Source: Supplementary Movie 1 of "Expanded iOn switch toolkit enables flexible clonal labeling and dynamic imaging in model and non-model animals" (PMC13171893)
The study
The authors electroporate plasmids into embryonic brains of several vertebrates. In the iOn switch, the fluorescent reporter is designed to turn on only after PiggyBac transposase (PBase) inserts it into the genome. They test labelling density, colour combinations, live imaging and tolerance of the procedure.

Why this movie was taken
The text cites Movie 1 for time-lapse imaging of brain tissue electroporated at high DNA concentration, as a check on cytotoxicity. The supplement's own movie numbering is inconsistent, so this could instead be the mouse slice recording comparing CAG::GFP (ordinary plasmid) with iOn RFP. Species is unsure (chick or mouse). Red and green are fluorescent reporters in electroporated cells; red is probably iOn RFP, but which construct gives green is not certain. Unelectroporated cells are unlabelled. Slice movies in this paper are confocal maximum projections. Single panel; tissue orientation is not stated. Printed clock 00:00:00 to 50:00:00, read as hours, 301 frames, so about 10 min per frame. Scale bar 50 µm.

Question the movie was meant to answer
What happens to the labelled cells over time, including their position, shape, brightness and survival?

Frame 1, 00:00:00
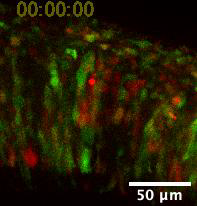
This is embryonic brain wall, a neuroepithelium about 120 µm thick at this stage, in which electroporation has given only some cells plasmid. In such tissue, progenitors span from the ventricular (apical) to the pial (basal) surface. Their nuclei travel along that length with the cell cycle and divide at the apical side, while newborn neurons settle basally. An iOn plasmid should stay nearly silent until PBase inserts it into the genome. Its reporter, probably the RFP here, is then inherited by daughter cells, whereas an ordinary episomal plasmid is diluted by division. The recording tests whether cells loaded with so much DNA stay healthy, move and keep expressing.

At the start, the labelled cells keep radial order: many GFP- and RFP-bearing cells are elongated and parallel across the wall. Some show mainly one reporter and others a mixture, though projected overlap can mimic co-expression. Along one surface the profiles are smaller and flatter, perhaps endfeet or young neurons. Near the opposite border an RFP cell about 11 by 15 µm is strongly rounded, while a GFP cell close by stays columnar. If that border is ventricular, the rounded cell may be entering mitosis, but stress could also round it. A few compact bright RFP spots might be debris or cut processes; one frame cannot tell.

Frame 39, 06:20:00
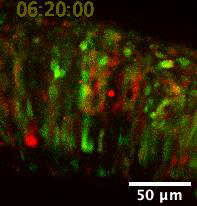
Progenitors at the presumed ventricular border seem to be shifting cell body toward that surface, as interkinetic nuclear migration would do. The clearest is the GFP cell there: it stays columnar for about three hours, then from about 04:10 its border end swells sideways, leaving a narrower shaft toward the opposite surface. No daughter pair is visible, so division is only a possibility.

The neighbouring RFP cell becomes teardrop-shaped, then compact and bright again, without dividing in the sampled frames. Mitotic rounding usually lasts about an hour or less, so six hours like this weakens the mitosis reading in the first note; a stressed cell or a bulky apical soma fits better. Both cells shift about 14 µm inward with the border itself, so this is tissue deformation or drift, not migration.

Toward the other surface, more compact GFP cells stand out, possibly young neurons. Radial order and expression persist, with no widespread death. One compact RFP body about 5 µm across stays beside the central column for hours, then jumps about 8 µm within ten minutes near 05:30, more like a carried cell fragment than a rooted cell.

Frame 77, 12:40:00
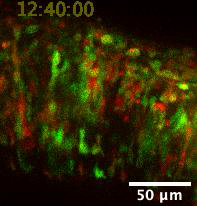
Most labelled cells survive and remodel rather than die. The RFP cell at the presumed ventricular border loses its compact, bright form by about 07:20 and by 12:40 stretches into a long radial profile, so the stress reading now looks too pessimistic. Its soma may be moving away from the border, though overlapping cells could contribute. The GFP cell nearby keeps its swollen end for over eight hours without dividing, arguing against imminent mitosis. A compact GFP profile brightens beyond these cells, so their line may not be the true ventricular surface.

Mid-wall, a stubby GFP cell becomes spindle-shaped with a side branch, its bright body about 12 µm nearer the presumed pial surface; this fits a migrating young neuron or a progenitor moving its nucleus basally. Two superficial cells with both reporters move 15–20 µm the same way between about 08:20 and 11:10, but neighbours only slightly deeper shift by less than about 7 µm, so tangential migration fits better than tissue shear.

Small RFP bodies cross roughly 10 µm of tissue between successive frames around 06:50–07:40, far faster than the cell bodies here; my guess is fragments inside an unlabelled phagocyte. More rounded profiles on one flank could reflect local death or differentiation.

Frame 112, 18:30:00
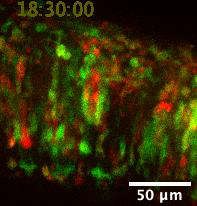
Progenitors at the presumed ventricular border appear to be dividing, which supports reading that side as apical. The RFP cell there concentrates its soma at the border, becomes a smooth sphere about 11 µm across at 15:00–15:10, spreads along the border at 15:20 and is columnar again by 15:50. Nearby, a slim cell with both reporters swells into a sphere of about 10 µm at 15:30–15:50, then drops to about half that area by 16:00. Such brief rounding at the apical surface fits mitosis; separate daughters are not resolved, perhaps because they lie at different depths. The swollen GFP cell loses its shaft and rounds only within the last hour, possibly for mitosis.

Under the presumed pial surface, a bright superficial cell with both reporters travels about 24 µm along the wall between 15:10 and 16:30, then pauses, while a deeper RFP cell barely moves; it is probably migrating tangentially, not carried by shear, though it dims briefly at 15:20. The mid-wall GFP cell advances little after 13:40; its soma compacts, keeps a thin trailing process and by 18:30 shows fine processes ahead, favouring a neuron ending radial migration.

Flattened, branched GFP profiles now occupy the outermost edge beyond the border, possibly endfeet or neurites. Persistent expression and remodelling argue against widespread toxicity.

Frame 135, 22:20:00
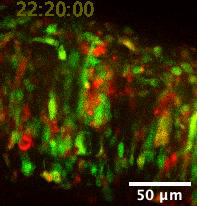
Labelled young neurons appear to be reorienting under the presumed pial surface. The GFP neuron's soma advances little, but from about 19:50 it elongates obliquely, and by 22:20 a process some 20 µm long lies along the surface; a second cell could supply part of it. Its supposed trailing process instead thickens after 20:20 into a separate spindle, so I probably merged two cells sharing a radial path.

At the opposite side, the rounded GFP cell spreads and regrows a tapering shaft without producing visible daughters, weakening my mitosis suggestion. The RFP cell is crescent-shaped at 19:10, solid for hours, then ring-like at 22:20. Its cytoplasm may surround a vacuole or unlabelled neighbour.

Beyond them, a flattened GFP profile rounds to about 9 µm and stays so for over an hour, favouring a whole cell over an endfoot. GFP granules appear briefly on one flank around 19:50–20:20, possibly one cell fragmenting; most labelled cells persist.

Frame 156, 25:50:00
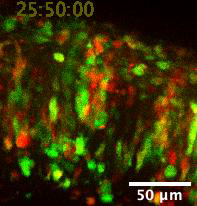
A young neuron under the presumed pial surface is migrating along the wall: a GFP soma on the flank travels about 15 µm between 24:20 and 25:50 while a cell just below it stays put, so shear cannot explain it. Most other labelled cells change shape but hold position. The mid-wall side's GFP neuron retracts or loses contact with its supposed 20 µm process; its soma rounds by 23:30 and lies isolated, oval and brighter by 25:50, while the superficial profile persists, so I probably joined two cells again. The mid-wall GFP spindle stays in place, showing no clear radial migration.

At the opposite side, the RFP cell is solid again by 22:30 and remains so; its ring form lasted under half an hour, weakening my vacuole or wrapped-neighbour suggestion. The rounded GFP cell beyond it elongates radially by about 23:30 without daughters, which fits a living cell changing shape. Nearby, one compact GFP cell is joined by a second at about 22:40, and the two stay about 8 µm apart: sisters are possible, though a neighbour could have moved in. Along the same side, another GFP cell suddenly appears as a sphere of about 9–10 µm at 25:40–25:50, possibly in mitosis. Survival and expression remain good.

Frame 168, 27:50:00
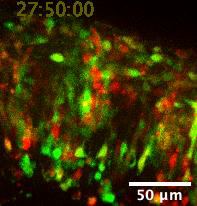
Progenitors near the presumed ventricular border are probably bringing their somata toward it, since a diffuse GFP patch sorts by 27:10 into two radial shafts sharing a basal-to-apical course and by 27:30 into two rounded bodies about 9 µm apart. No single mother cell is seen to split, so neighbours migrating independently fit better than sisters.

Beside them, one GFP profile breaks into finger-like pieces at 26:10, and most disappear within the hour, suggesting local cell death or a disintegrating process. An overlapping cell with both reporters survives as a small wedge with a thin radial process. The mid-wall GFP spindle thins, then mostly vanishes after 27:30 as an RFP profile strengthens below; it may have left the imaged depth.

My candidate daughter pair merges around 26:30 and later separates radially, weakening the sister reading. The rounded GFP cell suspected of mitosis narrows at 26:00 into a slender radial body by 26:10–26:20, with only a small remnant after that; rounding this brief fits mitosis, but no daughters are resolved. Under the presumed pial surface, the migrating GFP neuron goes about 11 µm farther by 27:10, stretching ahead, then draws back several micrometres. A round RFP body stands beside the radial column from about 27:00 to 27:50.

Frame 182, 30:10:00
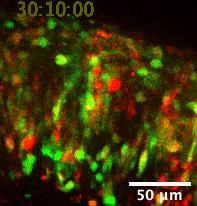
Cells in mid-wall are stretching radially, as progenitors or migrating neurons do. Above the strengthened RFP profile, a thin GFP profile builds from 28:10 into a spindle with a basal process, together about 35 µm long by 30:10. The spindle that vanished earlier may therefore have survived and slipped out of depth, though a neighbour could have replaced it.

A superficial RFP body merges with the radial column from about 28:10, then comes out again after 29:40 and stands as a bright sphere about 11 µm across at 30:00–30:10, some 8 µm along the wall. A round body stood at nearly the same place before 27:50, so this is probably one soma shifting in and out of overlap rather than a cell newly rounding to divide; stress rounding remains possible.

Under the presumed pial surface, an RFP radial column gives way after 29:20 to a flat profile, and a thin process appears alongside it, consistent with neurites turning tangentially.

At the opposite side, a long GFP shaft resolves into two cells, while the pair of rounded bodies makes contact again, still without clear division. Overall survival and expression persist.

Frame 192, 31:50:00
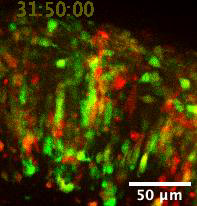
Cells in mid-wall keep their radial form while debris is probably being cleared around them. From 31:00 a compact body about 5 µm across, carrying both reporters, appears among them; it moves roughly 10 µm toward the presumed ventricle between 31:20 and 31:30, then is gone by 31:40. That is fast for a neuron's soma, so my guess is a cell fragment carried by an unlabelled phagocyte; in the developing brain, microglia remove apoptotic cells this way (PMC8732885). Two different bodies could also be involved. Nearby, an RFP body appears at 30:50, looks double or triple at 31:10–31:40 and single again at 31:50, which fits fragments better than division.

The superficial RFP sphere persists for 100 minutes, becoming slightly angular without daughters or fragments, which weakens both mitosis and imminent death.

The mid-wall GFP spindle thickens and straightens without clear advance. At the opposite side, the touching GFP pair resolves into radial profiles, again without division. A superficial GFP neuron flattens and extends a thin tangential process. Expression and survival remain widespread.

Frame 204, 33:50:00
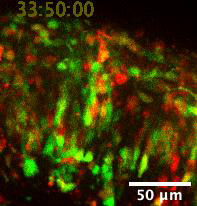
Cells in mid-wall appear to be shifting their somata within radial processes that stay in place. Two aligned GFP bodies become one long profile by 32:50, then its presumed apical end swells by 33:50, leaving a narrower shaft behind. This fits apical nuclear movement, although a cell entering the imaged depth could look the same. Neighbouring cells with RFP or both reporters sort into two compact groups along the same course.

At the presumed ventricular side, a GFP cell enlarges from about 33:10 to roughly 12 by 15 µm, a possible pre-mitotic soma. Nearby, another GFP cell's short sideways process is replaced within 20 minutes by a rounded body beside it, either a daughter, a translocated soma or a neighbour.

The doubled RFP body breaks into several pieces by 32:10, supporting fragmentation; a compact RFP body of similar size stands nearly 20 µm farther basally from 32:30 and holds there until about 33:10, so one piece may have been carried rather than lost. The superficial RFP sphere flattens and re-rounds without dividing, making mitosis unlikely after nearly four hours. GFP neurons nearby align tangentially, and a thin, curved neurite-like process appears on one flank.

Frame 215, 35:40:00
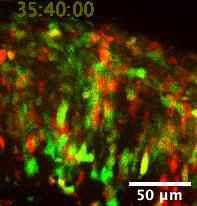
Young neurons under the presumed pial surface seem to be extending and then pulling in along the wall. Separate GFP profiles join by 34:10 into a tangential streak about 30 µm long, then condense after 34:40 into a thick rod that is roughly 14 µm by 35:40. This could be a soma advancing into its leading process, but overlapping neighbours could look similar. On the flank, the curved neurite-like process breaks into bright pieces from 34:30 and is lost by 35:20, suggesting retraction, degeneration or a shift out of depth.

The RFP sphere persists to 35:20, then dims beside an RFP body that was already there, so this is not convincing division.

In mid-wall, the swollen GFP end fades after 34:40, weakening my apical nuclear movement reading. The neighbouring GFP spindle loses its thin basal extension and thickens without advancing. At the presumed ventricular side, the enlarged GFP cell stays undivided for 2.5 hours, making imminent mitosis less likely. Most labelled cells persist.

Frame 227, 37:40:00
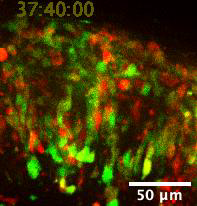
Cells in mid-wall keep changing shape along the radial axis. The thick GFP spindle slims after 36:20, shows a thin basal extension by 37:20, then dims and bends into a segmented profile by 37:40. Its soma may be squeezing along a process, but loss of depth or overlapping neighbours fits equally well.

Closer to the presumed pial surface, one of two adjoining RFP bodies separates by 36:40, then rounds and brightens about 10 µm farther along the wall while its neighbour stays radial. This suggests sideways displacement of a young neuron; I see no mitosis to make them sisters. The GFP rod shortens, then spreads into a wedge slightly back along its course, weakening my reading of a soma advancing into its leading process.

At the presumed ventricular side, a second RFP body appears beside an elongated one by 36:20 and persists, without preceding rounding, so a neighbour is as likely as a daughter. The large GFP cell on that flank elongates to about 17 µm, still undivided. Most cells survive.

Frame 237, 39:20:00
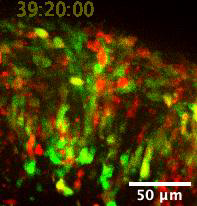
A young neuron beneath the presumed pial surface is probably migrating tangentially. A compact GFP body hardly moves until 38:10, then advances steadily about 11 µm along the wall to lie beside the rounded RFP cell, which stays put. Its neighbour's stillness argues against tissue shear, and the pace is plausible for a neuronal soma. The RFP cell's earlier sideways shift does not continue.

In mid-wall, the GFP spindle straightens by 38:10, thickens apically by 38:30 with a basal taper, then thins and curves by 39:20. Repeated shape change without net travel suggests its soma is shuttling within its process, not that it was lost.

At the presumed ventricular side, the large GFP cell shortens from about 17 to 12 µm without daughters, further weakening mitosis. Another becomes two-lobed by 39:20; without clear rounding first, a bend or neighbour is as likely as division.

Several cells with both reporters brighten together only at 39:20, more likely a shift in imaged depth than new expression.

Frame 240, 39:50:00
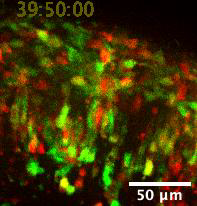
Cells at the presumed ventricular side are remodelling their radial processes rather than dividing. The two-lobed GFP cell becomes bent by 39:30, hook-shaped by 39:40 and a single rod about 18 µm long by 39:50, so a flexing cell or process now fits better than division. On the flank, a cell carrying both reporters shows a bright soma with a narrowing basal shaft at 39:30–39:40, then a compact body about 13 µm long as the shaft fades. Its apical end barely moves, suggesting its contents concentrate there or its shaft leaves the imaged depth.

The mid-wall GFP spindle straightens and thickens again without advancing, consistent with repeated soma deformation. Under the presumed pial surface, another GFP neuron seems to condense from a streak and shift about 8 µm by 39:40, with a thin process ahead by 39:50; overlap could exaggerate this.

The superficial cells that brightened together dim by 39:30, supporting an imaging or depth change.

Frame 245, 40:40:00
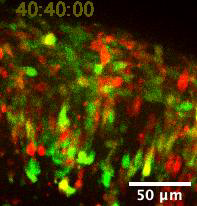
Cells near the presumed ventricular side are redrawing radial processes while their apical ends stay put. The flank cell with both reporters regains its basal shaft by 40:00 and keeps it, reaching about 24 µm, so its compact form was probably a brief loss of imaged depth or transient remodelling, not lasting retraction. Near the other flank, a GFP cell loses its sideways bulge and lengthens radially. The mid-wall GFP spindle again bulges apically with a basal taper, consistent with its soma shuttling in place.

Under the presumed pial surface, a cell with both reporters elongates, then rounds about 6 µm farther along the wall by 40:30; a soma may be entering its leading process, though a dimmer neighbour could have merged in projection.

In mid-wall, a small RFP body moves about 6 µm apically and dims while another stays still, arguing against drift. A larger RFP profile near the ventricle appears two-lobed, but without prior rounding, adjacent cells are as likely as division.

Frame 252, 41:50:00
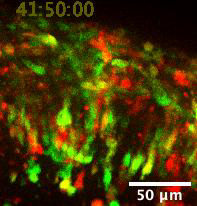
The mid-wall GFP cell may be entering mitosis away from the ventricle. It keeps a spindle outline until 41:20, becomes a smooth sphere about 11-12 µm across by 41:30 and holds it at 41:40, with a thin basal process still attached. By 41:50 it tapers basally again, without visible daughters. In other vertebrate brains, some progenitors keep a basal process while rounding to divide, but stress or soma deformation could look similar. The cell rounds in place, so this is no longer only the shuttling I proposed.

Under the presumed pial surface on one flank, a GFP neuron barely moves until 41:00, then travels about 18 µm obliquely along the wall by 41:50, with thin processes ahead and behind. A nearby RFP cell shifts only slightly, favouring active migration over shear. The superficial cell with both reporters re-elongates along the wall, so its rounding was transient. Most labelled cells persist.

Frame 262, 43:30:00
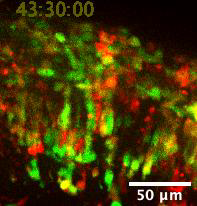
A mid-wall cell with both reporters probably divides away from the ventricle. Elongated at 42:30, it is a bright sphere about 11 µm across at 42:40, a doublet of two rounded lobes about 16 µm long at 42:50, and radial again by 43:00. Sphere to doublet within ten minutes fits anaphase and cytokinesis. The lobes differ in reporter mix, probably because a GFP neighbour overlaps one, and I cannot follow two daughters. The mid-wall GFP cell suspected earlier slims from teardrop to spindle without visible daughters; its rounding was also brief, so division along the viewing depth remains possible beside soma deformation.

At the presumed ventricular side, two adjoining RFP cells become one smooth body about 15 by 11 µm at 42:00–42:10, then splay into lobes by 42:20, one displaced sideways until about 42:50. A progenitor may have divided there, though overlapping neighbours could look alike.

Under the presumed pial surface, the rounded RFP cell shifts about 12 µm along the wall, elongating first tangentially, then obliquely with a tail toward mid-wall by 43:00, probably a young neuron on the move. The flank GFP neuron stretches, then draws its soma forward about 10 µm by 43:30, continuing its earlier course. Survival remains widespread.

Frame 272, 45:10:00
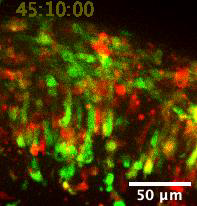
Young neurons under the presumed pial surface are migrating actively along the wall, now in opposing directions, which tissue shear or slice drift cannot easily produce. The RFP neuron stretches obliquely until 44:20, then compacts by 44:40 and ends about 10 µm farther along, slightly deeper; stretching and then pulling in the soma fits saltatory migration. The flank GFP neuron moves roughly 13 µm toward it with a dim tail behind. Closer to the surface, a GFP cell seems to emerge from the RFP cluster by 44:20, elongates and shifts about 10 µm tangentially, so some apparent double labelling there was probably overlap.

Another GFP neuron shortens, tilts inward and rounds by 45:10, though a dim neighbour exaggerates its length.

The mid-wall GFP spindle stays in place. At the presumed ventricular side, a cell with both reporters shrinks after 44:00 to a small bright remnant, from fragmentation or loss of depth, and a GFP cell becomes two-lobed without prior rounding, so division remains unproven.

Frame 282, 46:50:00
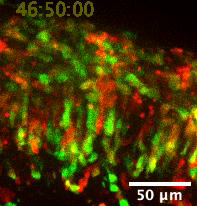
Cells toward the presumed ventricular side are remodelling quickly, without a convincing division. A cell with both reporters stays round, about 8 µm across, from 45:10 to 45:40, but it had already been compact for over two hours, which is long for mitotic rounding. It loosens by 46:00 and by 46:50 is a dim V whose arms meet at a brighter apical tip; sisters sharing an apical attachment could look like this, but so could two overlapping neighbours. On the flank, a GFP cell swells to a sphere of about 10 µm at 46:10, then dims to faint strands by 46:50; fragmentation, division or a depth change could each explain it.

Beside the V, a GFP cell's broad apical end gives way by 46:00 to a body about 10 µm farther basally, leaving small pieces behind. A soma may have moved, though another cell could have entered the projection. Nearby, the small bright remnant with both reporters enlarges again by 45:30, so lost depth or reshaping explains it better than my fragmentation reading. The two-lobed GFP profile resolves into two bodies.

Under the presumed pial surface, the RFP neuron shifts back about 8 µm by 46:30, then blends into a radial RFP profile; the flank GFP neuron continues about 7 µm forward, its tail now partly a second body.

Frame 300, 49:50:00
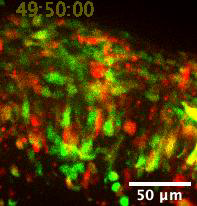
Young neurons under the presumed pial surface keep migrating along the wall in a stretch-and-shorten cycle. The flank GFP neuron thins into a tangential streak about 28 µm long by 48:20, then shortens by 49:50 nearer the RFP cluster, although overlap may exaggerate its length. A compact RFP soma stands apart from the radial column by 47:20, leaving a separate apical rod, so their earlier blending was probably projection. Two GFP somata farther along meet by 47:50 and stay together as one elongated profile.

At the presumed ventricular side, a small GFP cell swells to about 10 µm at 47:00–47:10 and is slim again by 47:20, brief enough for mitosis, but no daughters are visible.

In mid-wall, an RFP sphere about 11 µm across appears only at 49:50, as an angular RFP body some 23 µm basal to it is lost. A fast-moving soma, a cell rounding for mitosis or a depth change could explain this, and the recording is too near its end to decide. The GFP spindle shortens in place.

The V's arms separate by 49:20, one mainly RFP, the other carrying both reporters, so neighbours are likelier than sisters. Most labelled cells survive after two days.

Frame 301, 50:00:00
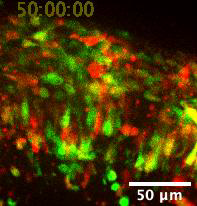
A mid-wall cell carrying RFP is probably dividing away from the ventricle, much like the cell with both reporters at 42:40–42:50. Its 11 µm sphere becomes, within 10 minutes, a doublet about 14 µm long, lying along the wall. The two lobes are each smaller than the sphere, with only a shallow notch between them, as expected early in splitting, and the pace fits anaphase and cytokinesis. This favours mitosis over the soma movement or depth change I left open. A basal progenitor could divide this way, but a neighbour entering the projection or early fragmentation could look similar, and the movie ends before separate daughters can be followed.

The adjacent GFP spindle holds its place, and the young GFP neuron near the flank stays elongated along the wall with little travel. Overall, most labelled cells remain bright, shaped and mobile after 50 hours, which argues against widespread toxicity, although without unelectroporated controls milder effects cannot be excluded.

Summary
Embryonic brain wall is built by radial progenitors, which shift their somata along apical–basal processes and divide, while newborn neurons settle basally. Electroporation labels some of these cells; iOn reporters should persist after PBase inserts them, while episomal plasmids dilute as cells divide. At 00:00 the labelled cells are mostly dim, radial and parallel. Mean GFP and RFP signal both roughly double by 50:00, GFP levelling off after about 30 hours, which fits reporter accumulation in surviving cells, though focus or tissue flattening could contribute.

Mid-wall cells mainly deform in place: a GFP spindle, followed with reasonable continuity from about 28:10, repeatedly thickens, tapers and balloons (41:30–41:50) without clear travel. Under the presumed pial surface, probable young neurons migrate along the wall; the clearest GFP neuron covers about 45 µm between 40:50 and 46:20 while a nearby cell stays put. Brief rounding of 20–30 minutes at the presumed ventricular border (15:00–15:50, 25:40–26:00) fits apical mitosis and supports the orientation. Sphere-to-doublet changes in mid-wall at 42:40–42:50 and 49:50–50:00 are the best division candidates. A few cells seem to fragment (26:10, 32:10).

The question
The movie answers it partly. Labelled cells mostly survive, stay bright and go on migrating and probably dividing, with only local possible fragmentation. Compact RFP specks become more frequent late, from about two to about seven per frame, while GFP specks do not; brighter reporter makes them easier to see, but some local death is possible. Some move 10 µm in ten minutes, as if carried by unlabelled phagocytes. In mouse, plasmid DNA in the ventricle itself draws microglia to the apical surface (PMC6325556), so clearance here need not reflect normal tissue. Sustained radial migration is not shown, and individual fates are uncertain because projected cells overlap and change depth. Without unelectroporated or low-DNA controls, the movie argues against widespread toxicity but cannot exclude milder harm. The paper's other recording shows RFP rising while GFP stays level over 20 hours; here both rise, so no dilution of GFP is visible, but construct identity and display scaling prevent a firmer reading.

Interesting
First, some mid-wall cells probably divide away from the ventricle. A cell with both reporters goes from sphere to doublet at 42:40–42:50, and an RFP cell does so at 49:50–50:00. Confidence is moderate for both, since daughters are not followed. Chick pallium has basal mitotic cells distinct from TBR2-positive cells (PMC4725208), so phospho-histone H3 with PAX6 or SOX2, plus TBR2, in 3D would test it in either species.

Second, superficial neurons move along the wall in opposing directions at 43:30–45:10, with stretch-and-shorten cycles, and others travel at 15:10–16:30 and 24:20–27:10. They may be tangentially migrating neurons, or radial neurons that lost guidance in the slice. Confidence is good for movement, low for identity; sparse 3D tracking, neuronal subtype staining and comparison with intact brain would help.

Third, compact GFP cells lie beyond the presumed ventricular border at 25:50 and form a row of round bodies at 50:00, and a cell there swells for only 20 minutes at 47:00. They could be delaminating, dying or apically dividing cells, or the border may be misplaced. Confidence is low; ZO-1, N-cadherin, cleaved caspase-3 and phospho-histone H3 staining would separate these.

